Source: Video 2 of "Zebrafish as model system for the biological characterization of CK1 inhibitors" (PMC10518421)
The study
The authors test whether zebrafish embryos can be used to evaluate small molecules designed against the human kinase CK1δ. They compare human and zebrafish CK1 enzymes in vitro, and examine embryos treated with the compounds or injected with morpholinos against csnk1da or csnk1db.

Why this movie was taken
It belongs to a set of six movies of embryo hearts (solvent, compounds and morpholinos). A wild-type strain (TüAB) embryo was dechorionated at 24 hours post fertilization (hpf) and kept in 10 µM G2-2, an IWP-based compound, renewed daily. The related still figure shows hearts at 72 hpf, after 48 h of treatment; this movie is probably the same stage. The live embryo is immobilized in methylcellulose. Single panel, colour transmitted light on an inverted stereo microscope; no fluorescent marker is described. No scale bar or clock is printed, and the frame rate is not stated.

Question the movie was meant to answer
What do the heart and the blood look like, and how do they move, in an embryo treated with this compound?

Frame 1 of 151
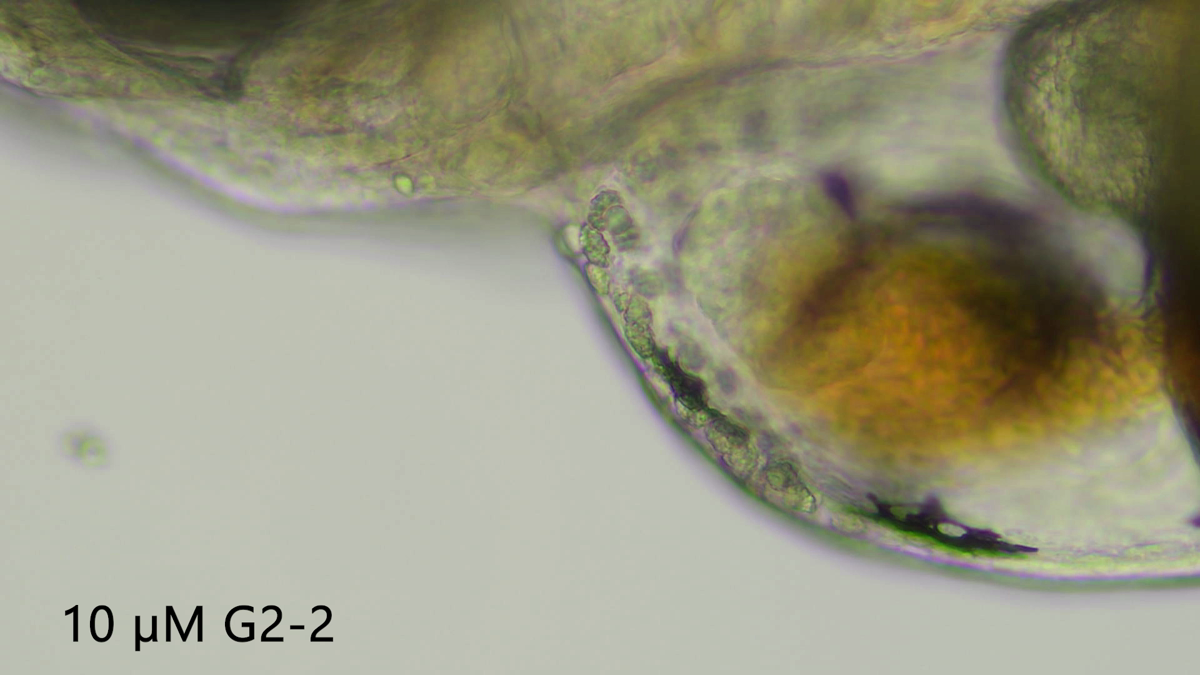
This is the heart of a living zebrafish embryo, lying in the fluid-filled pericardial cavity between the lower head and the dense yolk. At about 72 hpf, the probable age here, a zebrafish heart normally has two looped chambers: venous blood crosses the yolk into the thin-walled atrium, passes into the muscular ventricle, and leaves through the outflow tract toward the gill arches. Each beat should largely replace the blood inside. The movie asks whether that filling and emptying persists under G2-2, a compound designed against CK1δ; because IWP-type molecules were first known as Wnt-secretion inhibitors, a cardiac effect would not by itself identify the target.

Red cells are already making haemoglobin, since their own absorption marks a large, dense blood pool in the middle of the cavity, reaching toward the yolk. Its position suggests a blood-filled atrium, with the paler outline on the head side perhaps the ventricle, but the chamber walls are too blurred to be sure. The pericardium bulges ventrally and leaves clear fluid around the blood, which suggests oedema, while melanophores and rounded, granular cells line its wall. One frame cannot distinguish a filled, beating chamber from stagnant or pooled blood; motion must decide that.

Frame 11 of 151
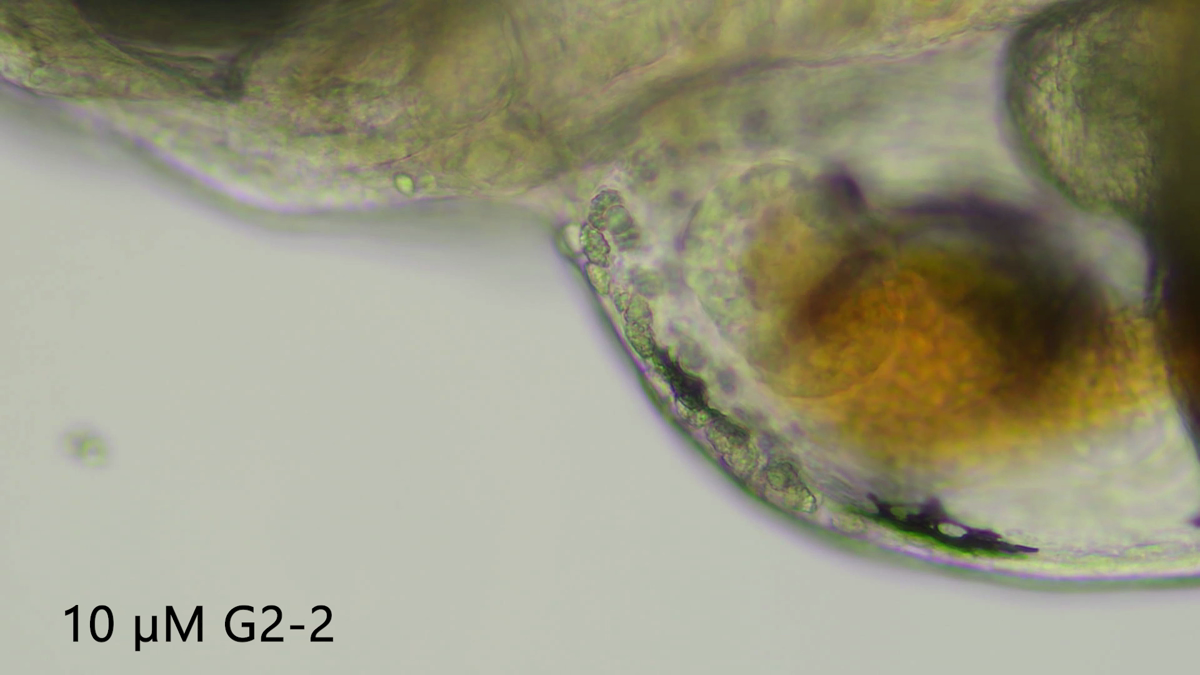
The head-side chamber is slowly taking in blood, so the central pool belongs to a living heart with moving blood and is not simply a clot. Blood that was diffuse at this chamber's edge gathers over these frames into a distinct pocket inside a pale rim, while a curved wall becomes visible across the front of the main pool. This supports the earlier guess that the head-side chamber is the ventricle, its pale rim being muscular wall. Part of the change could also come from the chamber rotating or shifting in focus.

The source is probably venous: where red-cell groups at the yolk-side inflow can be followed, they drift from the yolk toward the presumed atrium while the ventricle fills. The atrium stays full and does not squeeze, so this looks like passive filling of a relaxed ventricle rather than a beat. The neighbouring melanophore changes shape, probably as the filling ventricle presses on it, while the distended pericardium holds its form. Neither chamber contracts in this interval, so contractility and forward output are both still to be shown.

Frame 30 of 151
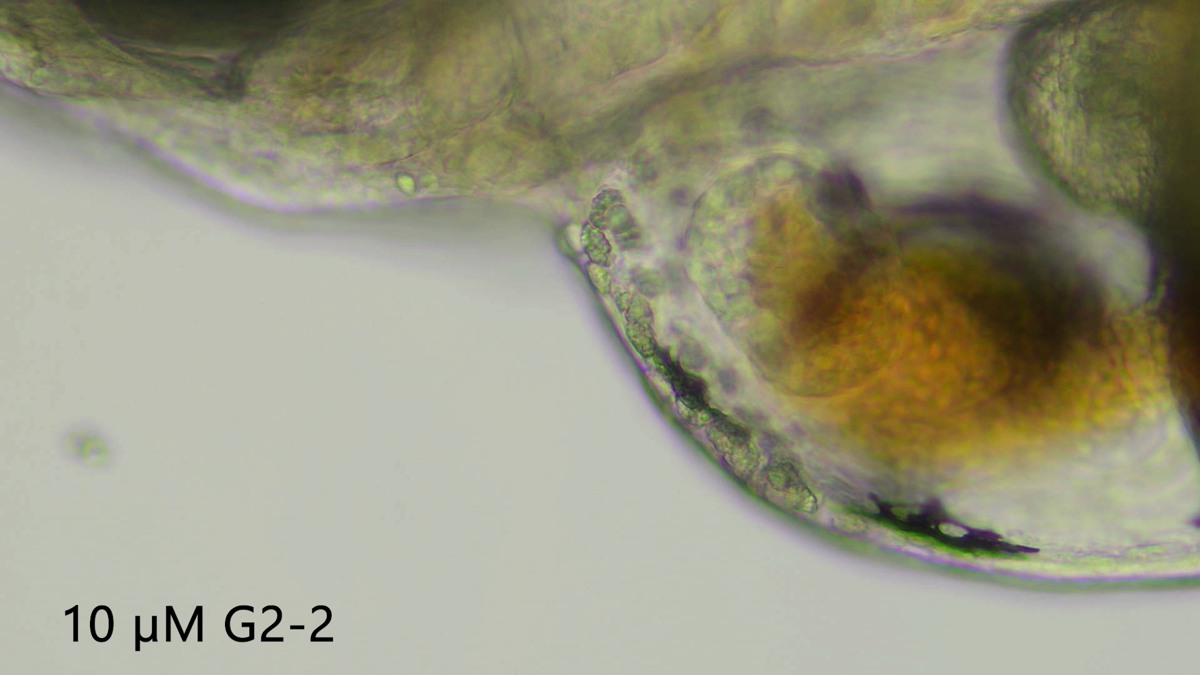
The ventricle appears to stay in its filling phase: the blood pocket spreads along the inside of the pale wall, mostly early in the interval, and then holds nearly the same size with only small changes in outline. No strong squeeze that empties the chamber is visible, so the heart is probably relaxed or contracting weakly; without a frame rate, this cannot be turned into a heart rate. The pale rim now resolves into rounded, cobblestone-like units, probably bulging myocardial cells seen partly face-on, which fits the ventricular identification.

The presumed atrium remains packed with blood, and its grainy pattern shifts slightly, as it does near the yolk-side inflow. Red cells therefore seem to be nudged rather than locked in a clot, though wall movement could contribute. Blood entering faster than the ventricle ejects it, or sloshing back between chambers, would explain this congestion; neither is shown yet. The swollen pericardium is unchanged.

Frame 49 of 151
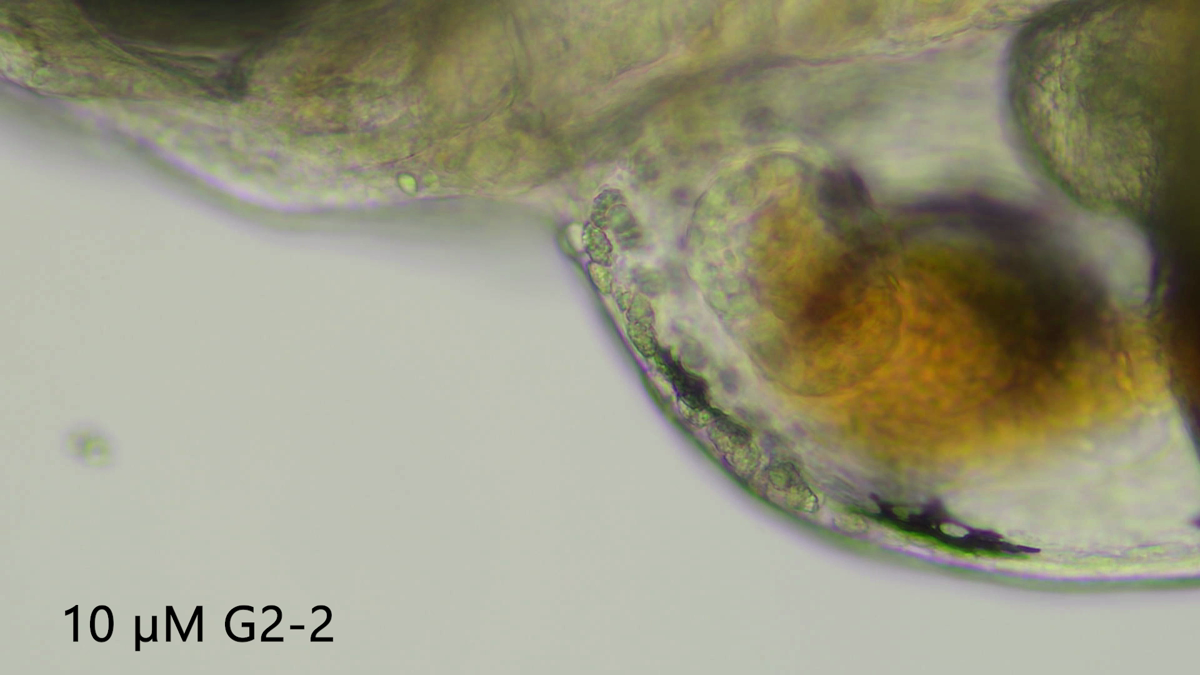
The ventricle remains relaxed or nearly so: its blood pocket and cobblestoned wall hold almost the same outline throughout, with no emptying squeeze. The clearest change is at the yolk-side inflow. Red cells there barely creep for most of the interval, then in the last two or three frames separate into elongated profiles and shift toward the yolk, faster with each frame, while the yolk surface itself stays still. Individual cells or groups are therefore moving, which argues against a solid clot, but this late movement runs backward, away from the atrium. The blood column also thins there. The venous end of the heart may be starting to shorten before the rest, though elastic recoil of the overfilled atrium could also push cells back.

A smooth, rounded border also becomes clearer where the two chambers overlap. It is probably the rear wall of the ventricle lying across the front of the atrium, or the atrioventricular junction. If it is the ventricular wall, some of the blood I assigned to the atrium lies inside the ventricle. The atrium itself stays full, so the blood is congested but not fixed, and the oedema is unchanged.

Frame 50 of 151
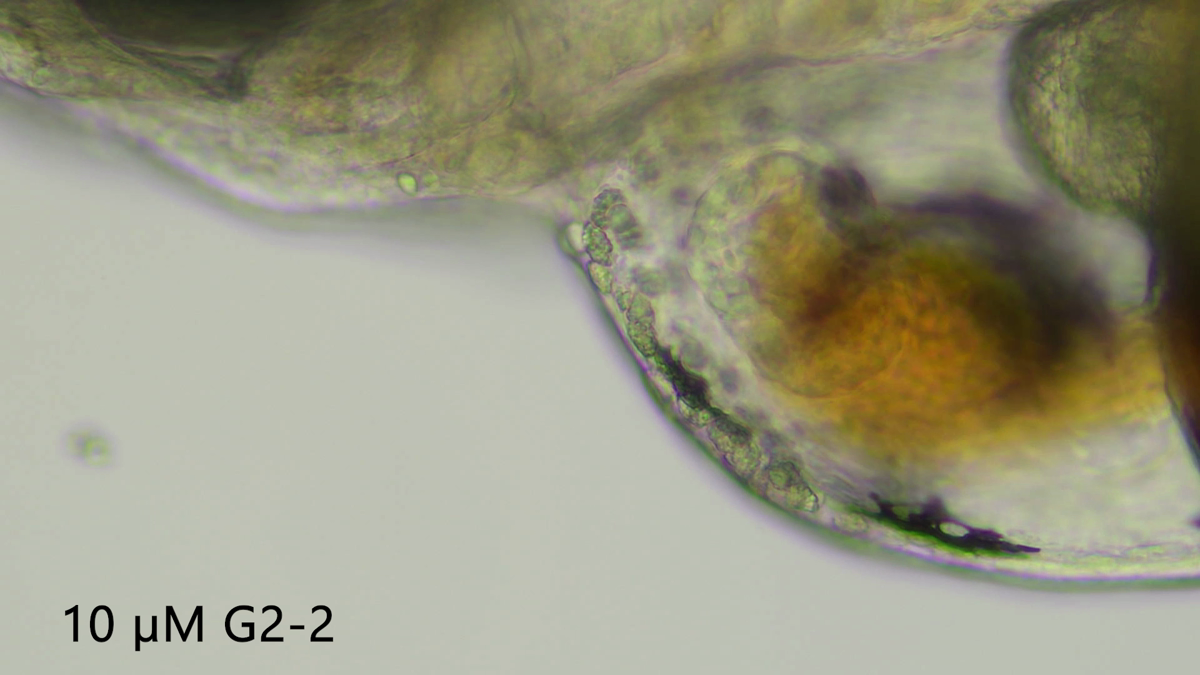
The heart leaves its quiet phase abruptly: within one frame, red cells in the yolk-side inflow go from separate, elongated profiles to smooth streaks running along the channel between yolk and atrium. The cells are probably moving fast enough to smear during the exposure, far faster than the earlier creeping. The neighbouring yolk surface is drawn slightly toward the heart, and the atrium begins to lose blood area, as expected if an atrial contraction is starting near the inflow. In zebrafish, pacemaker cells lie at the junction of sinus venosus and atrium (PMC3473062).

The streaks alone give only the axis of flow. Because the same cells were already speeding up toward the yolk just before, backflow toward the yolk is the likelier reading, although they are too smeared to follow. The ventricle's blood pocket grows only slightly while its pale wall changes little, so activity begins on the atrial side, with no ventricular ejection yet. The earlier stillness now looks more like a pause between beats than continuously feeble motion.

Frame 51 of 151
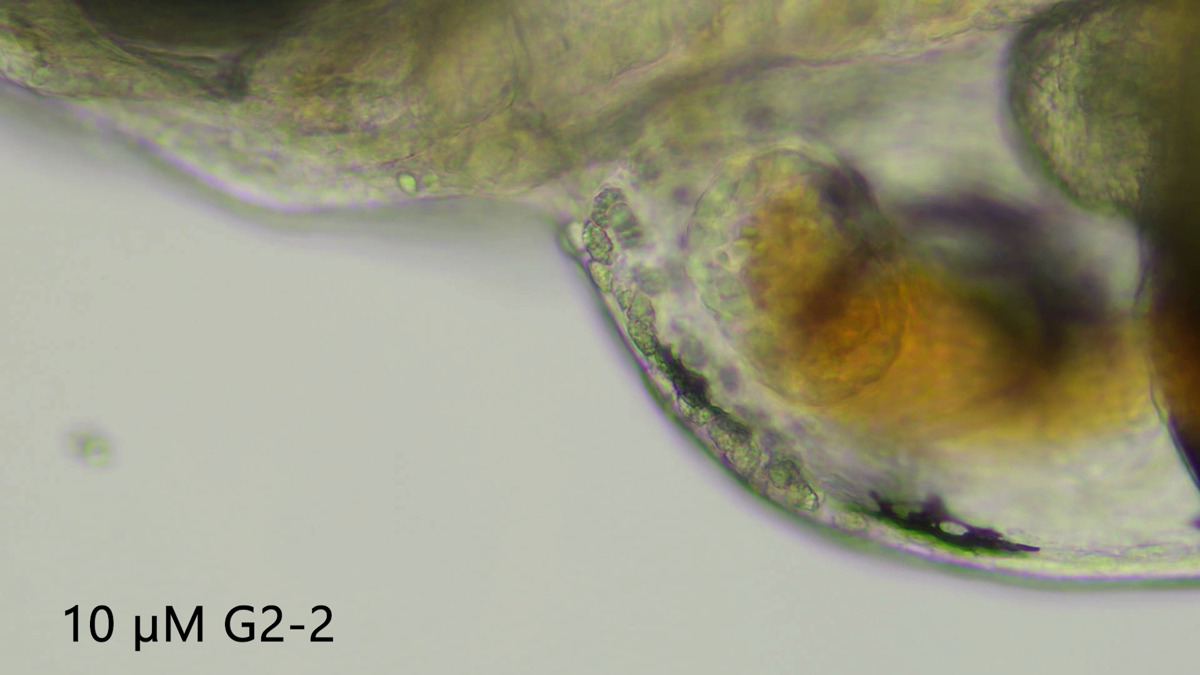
The atrium is now contracting: within one frame its blood-filled body narrows from a broad, rounded mass to a slimmer band leading to the yolk, as its dorsal side moves inward and its ventral edge draws up. The yolk surface is pulled further toward the heart, as expected if the shortening atrial muscle tugs on its inflow attachment. This strengthens the reading of the previous frame as the start of atrial systole, and shows that the atrial muscle still produces a substantial squeeze under G2-2.

The rounded border returns sharply as the atrium draws back, enclosing blood continuous with the head-side pocket. It is therefore probably the ventricle's rear wall, and some of the blood I first called atrial is ventricular. The ventricle looks slightly fuller and rounder, consistent with blood being pushed forward into it, though a changed viewing plane could contribute. Backflow toward the yolk is not excluded, and ventricular ejection has not yet appeared.

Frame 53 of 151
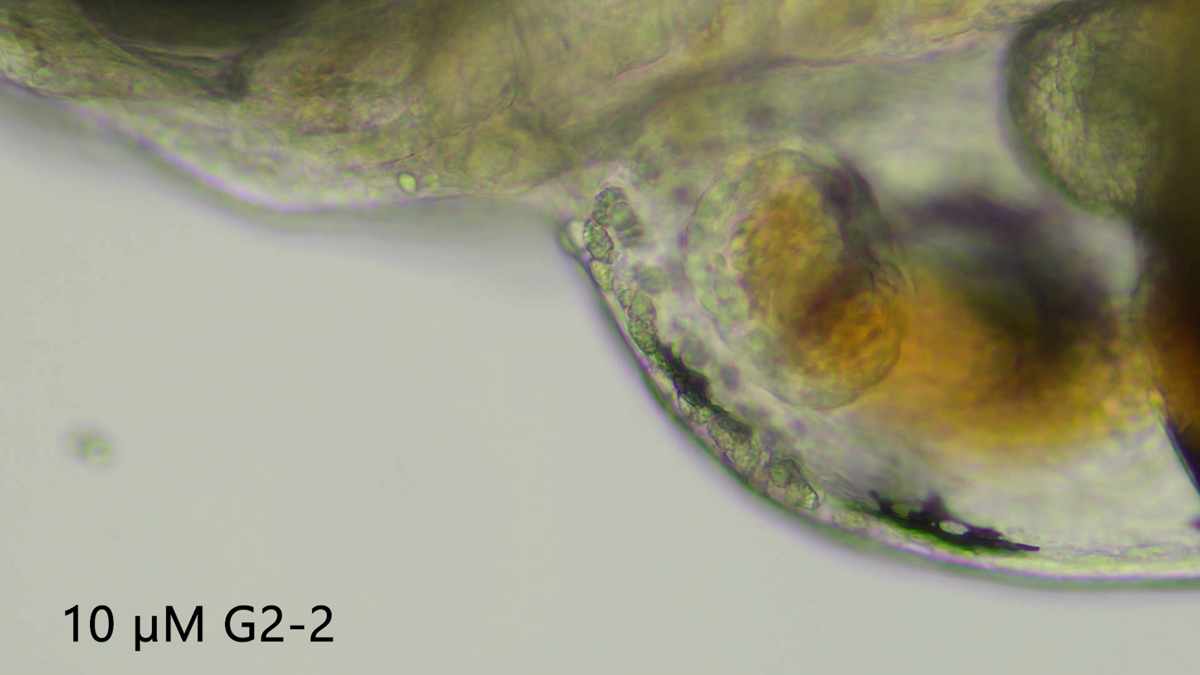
The atrium reaches its tightest squeeze in the first of these two frames and only begins to let go in the second. Its blood-filled body is then about 30% smaller in outline than during the pause, and the yolk surface and pericardial floor are pulled furthest toward it. Red cells at the inflow regain a grainy appearance, so flow there probably pauses as the atrium turns from emptying to refilling.

The ventricle is at its fullest on the head side, where its blood forms a broad, rounded pocket that has grown since the atrium fired. This fits blood pushed forward by the atrium. The part beside the atrium becomes compact and sharply bordered, set off by the darker crease of the inner bend, and pale cobblestoned muscle shows outside it. That could be the inlet end of the ventricle starting to contract, but withdrawal of atrial blood from in front of or behind it would look much the same. The head-side pocket has not shrunk, so net ventricular emptying is not yet visible, and neither is blood in the outflow tract.

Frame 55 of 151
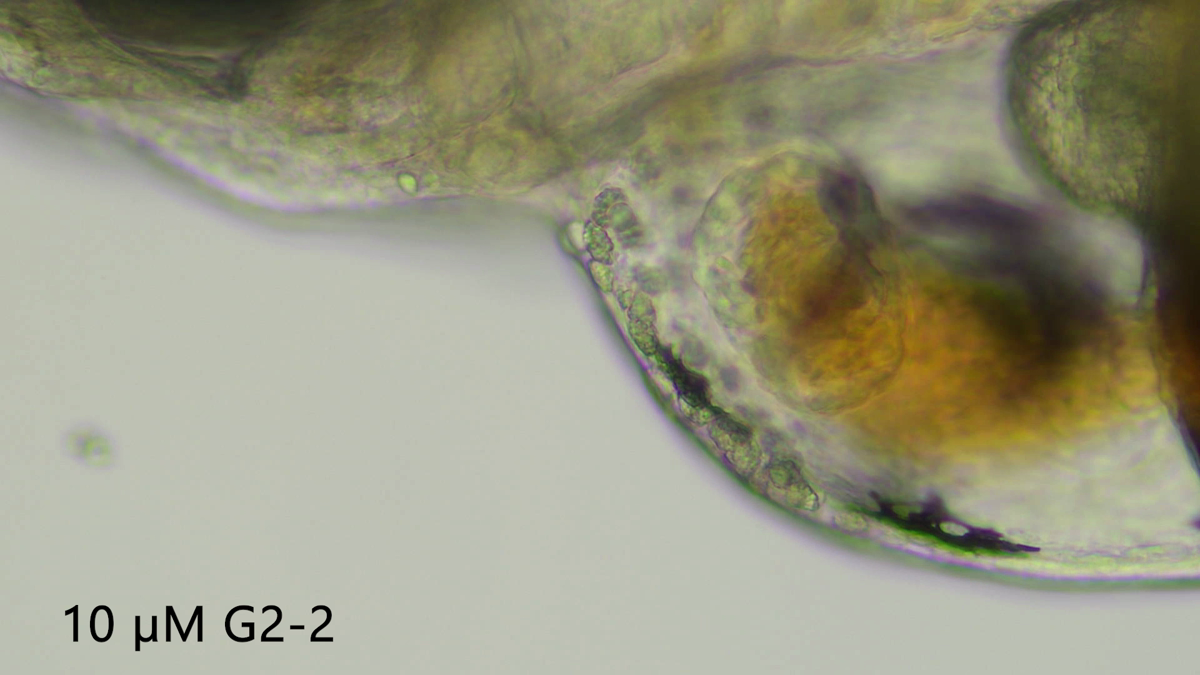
The atrium refills quickly while the ventricle is still full. The atrial blood spreads again dorsally and ventrally, recovering roughly half of what the squeeze displaced, and the yolk surface springs away from the heart as the pull on the inflow attachment releases. Red cells at the inflow lose their separate profiles and blur into short streaks along the channel, so blood is moving fast again. Venous blood drawn into the expanding atrium fits best, since the ventricle has not yet given up blood that could return to it; the blurred cells cannot be followed to prove this.

The ventricle's head-side pocket keeps its large size through both frames, grainy with red cells. The part beside the atrium looks broader again, partly because atrial blood is once more overlapping it. The head-side border shifts slightly, so the chamber may be tensing or twisting before it empties. A delay of about five frames now separates the atrial onset from any clear ventricular emptying, as expected if excitation is slowed at the atrioventricular junction.

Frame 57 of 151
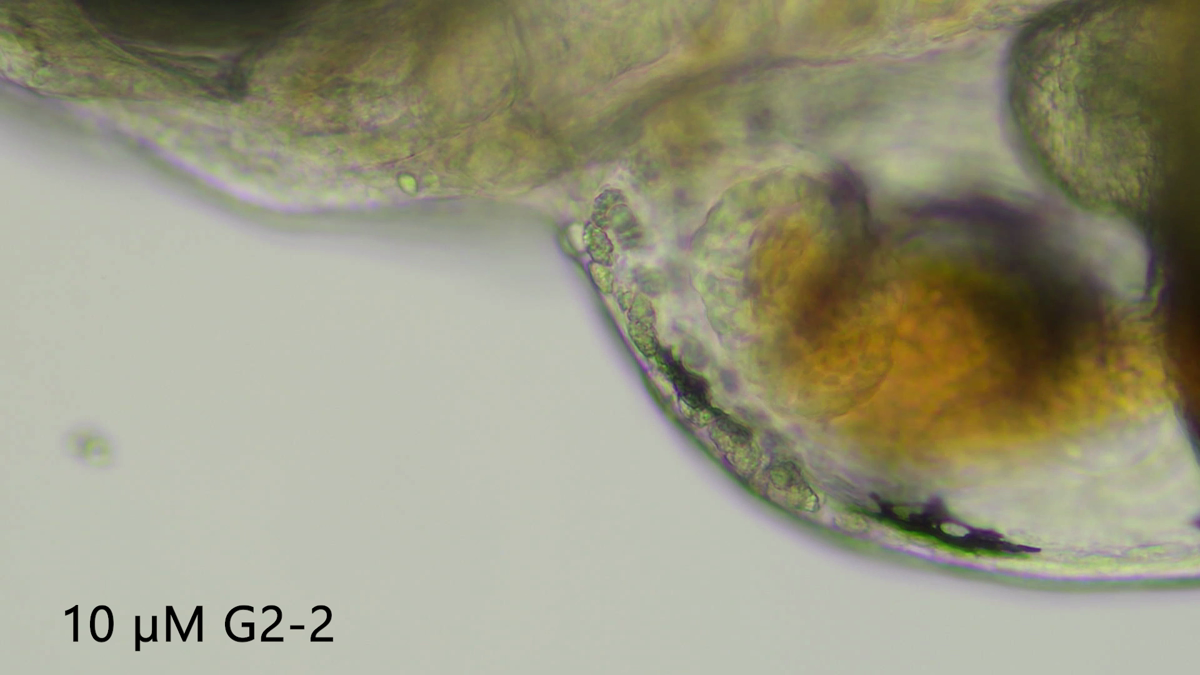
The ventricle is now emptying clearly for the first time. Its head-side blood pocket narrows to a slim band, losing about 30% of its outline over both frames, while the cobblestoned muscle outside it thickens and its dorsal edge and rear border draw inward. Lumen loss with wall thickening fits real myocardial shortening better than rotation alone, though some twist probably contributes. Coming after the atrial squeeze, this shows that excitation still passes from atrium to ventricle under G2-2.

The atrium meanwhile grows rounder and fuller, especially dorsally beside the ventricle, so the two chambers are working in opposite phases, as expected with a conduction delay between them. Red cells at the inflow change from streaks to distinct grains as the yolk surface eases further away, so filling there has probably slowed. Blood leaving the ventricle must go to the outflow tract or back into the atrium. The fuller atrium would fit either venous filling or regurgitation, and the outflow tract is not resolved. Some blood remains in the ventricle, so emptying is still partial.

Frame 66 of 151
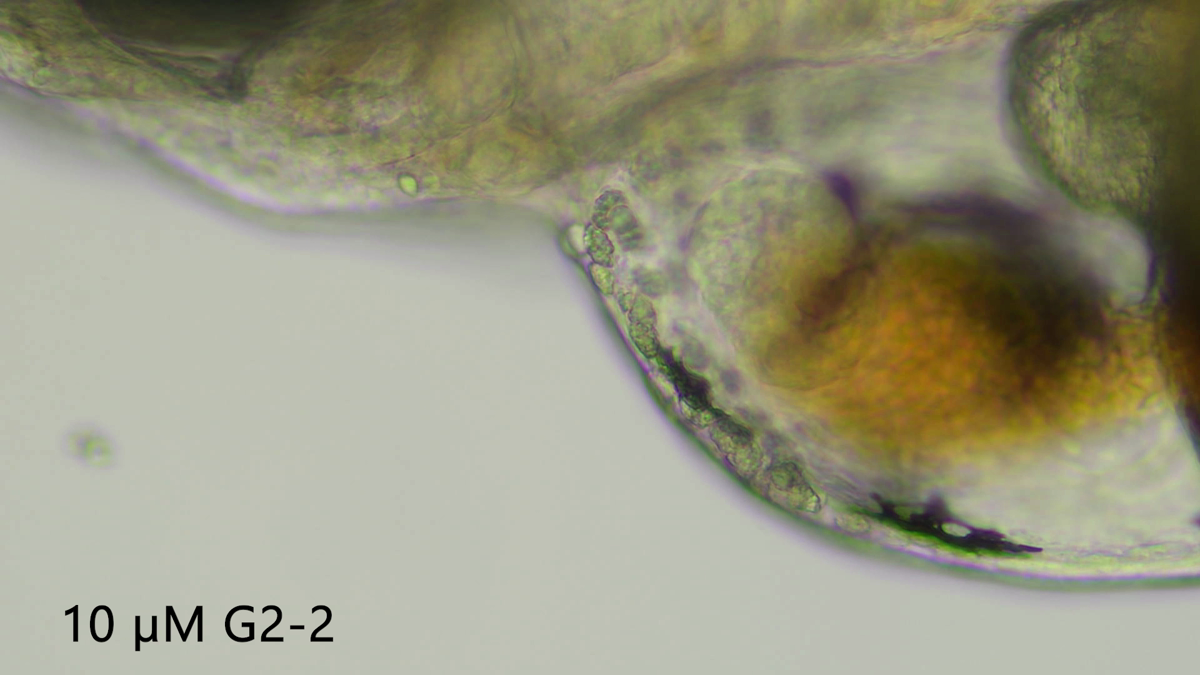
The ventricle completes a long, slow squeeze. Its head-side blood pocket thins and fades into a diffuse tint, quickly at first and then more gradually, until its outline is less than half of what it was at its fullest. The part beside the atrium pales and its rear border keeps drawing toward the inner bend, so the lumen is still closing late in the interval and relaxation has not clearly begun. This beat empties the ventricle further than I had judged, though a residue persists and some of the fading could be the chamber turning out of focus. The pale ventricle with diffuse blood resembles the opening of the movie, so the early spread of blood was probably slow filling after a previous beat.

Red cells at the inflow can now be followed: they travel from the yolk toward the atrium, slowing steadily until they almost stop. Venous blood is therefore entering the atrium while the ventricle contracts, which explains at least part of the atrium's filling. Regurgitation from the ventricle could add to it, because the route of the expelled blood is still not seen.

